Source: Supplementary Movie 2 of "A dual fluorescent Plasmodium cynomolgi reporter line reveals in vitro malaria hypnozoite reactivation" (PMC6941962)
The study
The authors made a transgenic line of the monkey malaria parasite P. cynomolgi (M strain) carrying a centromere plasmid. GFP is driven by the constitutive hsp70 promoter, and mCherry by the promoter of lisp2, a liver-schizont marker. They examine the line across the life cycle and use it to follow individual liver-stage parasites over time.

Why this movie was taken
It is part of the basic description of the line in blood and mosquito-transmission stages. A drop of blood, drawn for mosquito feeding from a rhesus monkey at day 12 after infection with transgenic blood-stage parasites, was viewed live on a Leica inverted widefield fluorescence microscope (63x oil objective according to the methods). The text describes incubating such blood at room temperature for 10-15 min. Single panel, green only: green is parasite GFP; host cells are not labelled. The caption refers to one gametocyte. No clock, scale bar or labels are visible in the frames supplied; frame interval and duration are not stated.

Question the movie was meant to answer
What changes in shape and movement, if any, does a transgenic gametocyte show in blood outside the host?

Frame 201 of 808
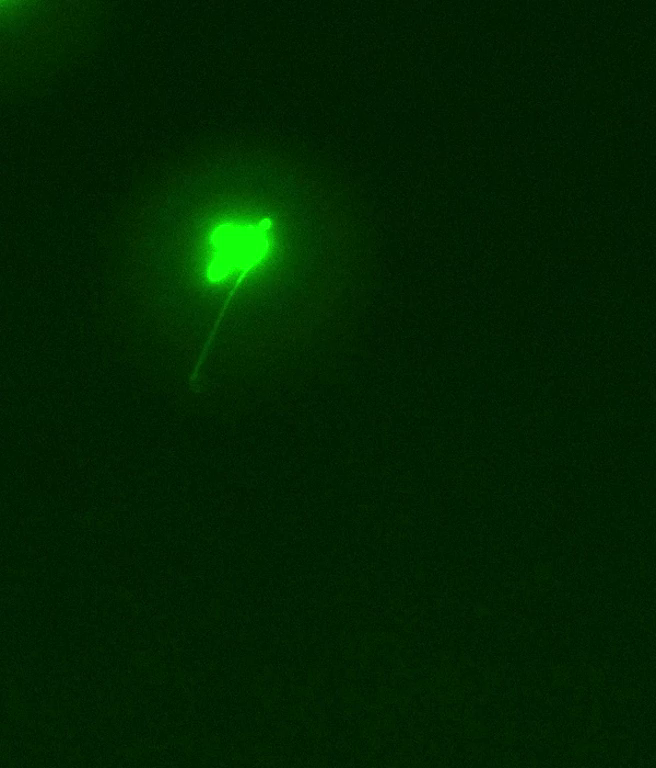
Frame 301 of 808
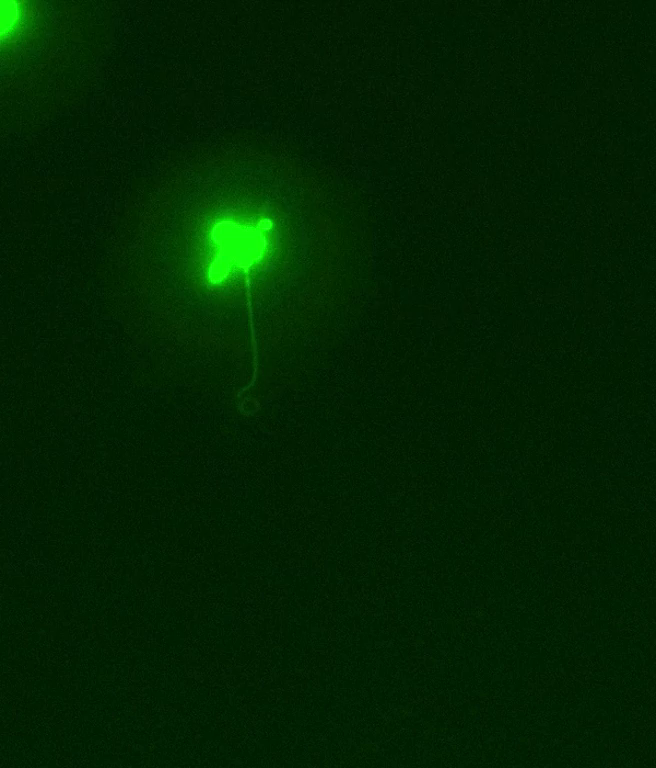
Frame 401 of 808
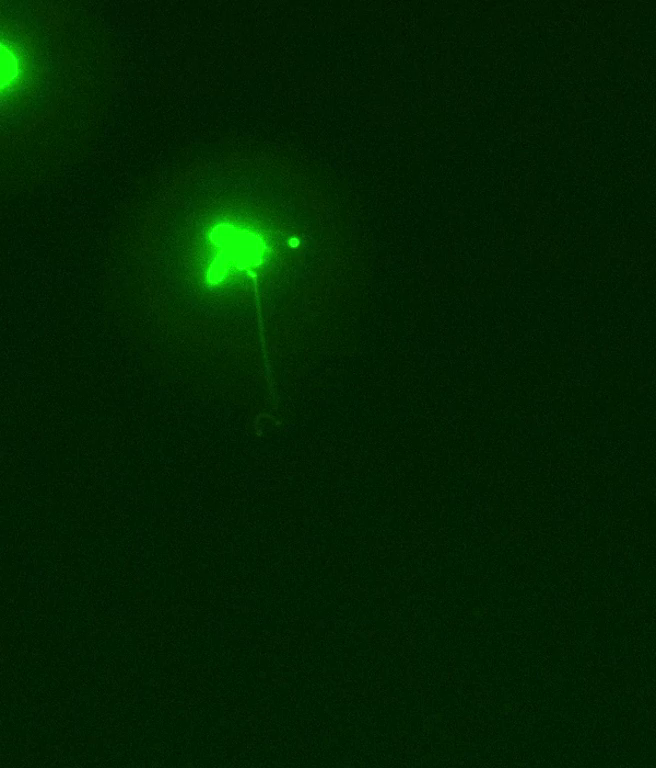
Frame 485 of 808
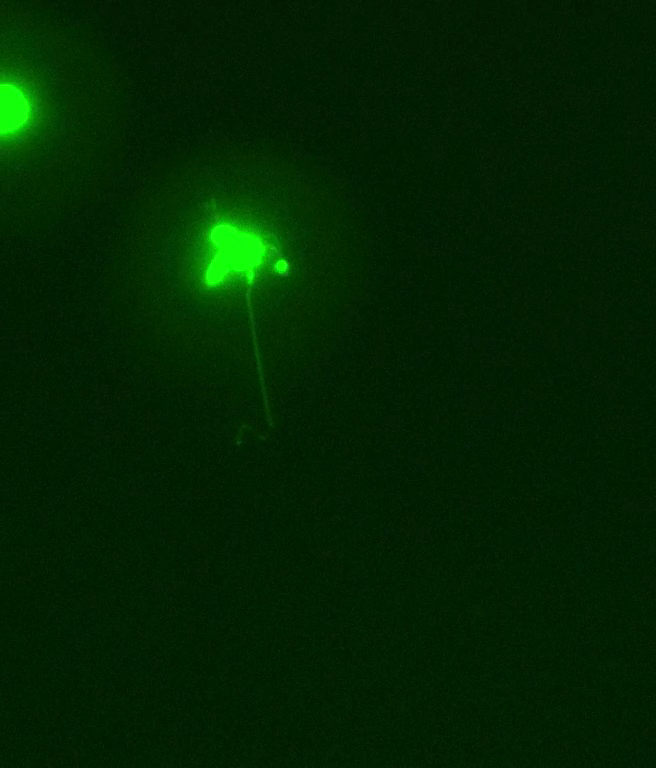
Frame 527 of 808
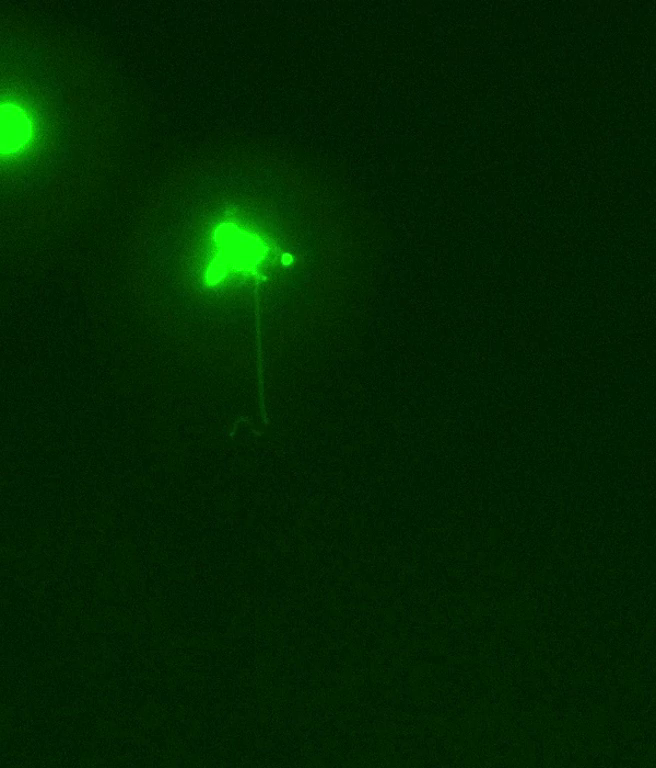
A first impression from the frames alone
Gamete loses its fast beat while attached and becomes a stiff rod that stays stiff after release. Frames: the anchored filament is smeared and swings widely until about 114. By 201 it is thin, sharp and nearly straight, and it remains so after separation (636-795), when no neck can hold it taut. Established: Plasmodium male gametes are driven by a dynein-powered axoneme, and axonemes short of ATP can lock into stiff, rigor-like states. Inference: the shaft may be in a rigor-like or otherwise motor-arrested state while its end still bends, so the arrest would be regional. Light damage, an incomplete axoneme or partial sticking are alternatives. Sharper focus could explain some of the narrowing, but not the lost bending.

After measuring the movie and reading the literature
Malaria male gamete stops thrashing before breaking free
In one movie, one malaria male gamete lost its large thrashing movements while still attached to its parent cell and then came loose as a slow, nearly straight rod with a curled tip; why it stopped was not tested, and ordinary loss of motility is the likeliest reason.

What cannot be tested comes first. This is one filament, on one cell, in one movie, with no clock, scale, unlit control or marker of microtubules or ATP. The cause of what follows is therefore inferred.

Male malaria gametes are little more than a membrane-wrapped flagellum, and they normally beat hard to pull free. Here one filament emerges from the lower side of a GFP-bright gametocyte. The file holds 96 separate exposures, each repeated about eight times. In the first 14 the filament is a smear 17 px wide, turning about 14 degrees between exposures. From frames 201-227 it is mostly a line about 7 px wide, 0.2 px from straight, turning 3-4 degrees, with a few wider exposures such as 211. The cell's own edge sharpens by only about a tenth, so focus does not explain this. After separating around frames 619-635 it remains a narrow, nearly straight rod about 145 px long. The observation is confirmed in 1 of 1 filament followed. The curled far end clearly reshapes until about frame 400; later it looks nearly fixed, but my correlation is permissive and the curl is blurred after about frame 577.

A second, wavy filament early in the movie covers about 274 px between two exposures, if it is one gamete. The freed rod covers 8 px per exposure and a round neighbour 4 px, both mainly downward. The rod may be carried by flow, or swim weakly.

The best reading is that the shaft's motor has stopped or slowed severely (about 80%). Two measurements fit less well: the integrated shaft signal halves, which could mean bleaching, a halo-fitting effect or overlapping gametes early on; and the rod outpaces the neighbour twofold. 'Rigor' is not supported, since a straight shaft suits an inactive axoneme at least as well.

Ordinary causes suffice. The nearest paper I opened describes fast, slow and immotile states in a rodent malaria parasite, with slowing by age and glycolytic inhibition. Another reports that phototoxicity limits live imaging of male gamete formation. The movie cannot separate energy loss from light damage.

The source paper says only that exflagellation could be viewed; Fig. 1, the supplementary text and the review file add nothing on it. What is left as new is a single P. cynomolgi example and a possible order, shaft first and far end later, with release after the large beat had gone. I score it as a new case of a known kind.

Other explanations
1. Sharper focus only. For: cell edge sharpens slightly. Against: much too small for 17 to 7 px, and swings drop too. 0.03.
2. Early smear is two or more overlapping gametes, later one. For: integrated shaft signal halves. Against: the swings of the whole filament also fall and no second gamete was seen leaving along it; but not tested directly. 0.07.
3. Tension or flow straightens the filament. For: the neighbour drifts the same way. Against: still nearly straight after separation. Sole cause 0.05; contributor to orientation and transport likely.
4. Empty membrane tether, live gamete at the curled tip. For: quiet shaft with a reshaping end to about frame 400. Against: shaft keeps length and straightness with both ends free (inference). 0.05; no microtubule label to test it.
5. Partial sticking to glass. For: slow. Against: attached shaft pivots and freed rod translates and rotates. Sole cause below 0.05.
6. Rigor-like locked axoneme (the first reader's reading). For: shaft quiets before the tip. Against: straight rather than frozen in waves; no direct test possible here. 0.1, counted within the arrest explanation.
7. Switch to the known slow beat. For: tip reshaping, remaining pivoting, weak excess speed over the neighbour. Against: shaft shape nearly constant. Cannot be excluded; counted within the main explanation.
8. Light damage as the cause. For: fluorescence illumination throughout; halo 27.5 to 20.4, a possible bleaching sign. Against: faint projections on the parent still change at frames 335-560 and a beaded thread still moves at the end, though flow may move them.

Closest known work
NEAREST: PMC4150949 (opened; P. berghei): fast, slow and immotile states of male gametes; glycolysis inhibitors and age shift gametes to slow or immotile. Same: loss of flagellar motility. Different: other species, populations of gametes, no single attached gamete followed through beat loss and release. Left as new: one P. cynomolgi example and a possible shaft-then-tip order.
PMC8853644 (opened; P. falciparum live imaging): phototoxicity limits imaging; beat loss along one gamete not in passages read.
PMC2944832 (opened): abnormal flagellar movement in a PF16 knockout; genetic cause.
PMC12223287 (opened): LDH2 supports cytokinesis/exflagellation; motility normal in the knockout.
PMC10719364 (opened): nucleus coiled around the axoneme; structural.
PMC13485598 (opened): search terms matched only references; not assessed.
PMC6249098 (abstract only): dynein switching and bending.
Holographic study of malaria gametes recalled from memory, searched twice, not found.

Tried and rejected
First shaft tracker was contaminated by the cell halo in the attached phase (only its free-phase rows are used) and was replaced by polar ridge tracing. First tip-aligned correlation misplaced the shaft end at 401-427 and 551-569 and was replaced by an aligned correlation, itself permissive. An earlier tracking run returned nothing. The first version of this report listed a frame-27 position for the swimming gamete; that detection lay near the tethered tip and is withdrawn. Focus and repeated frames rejected as explanations. Speed in micrometres and beat frequency not attempted: no scale or clock. Overlapping gametes, residual small waves and bleaching were not tested separately. Searches on photodamage, rigor and quiescence gave no direct match.

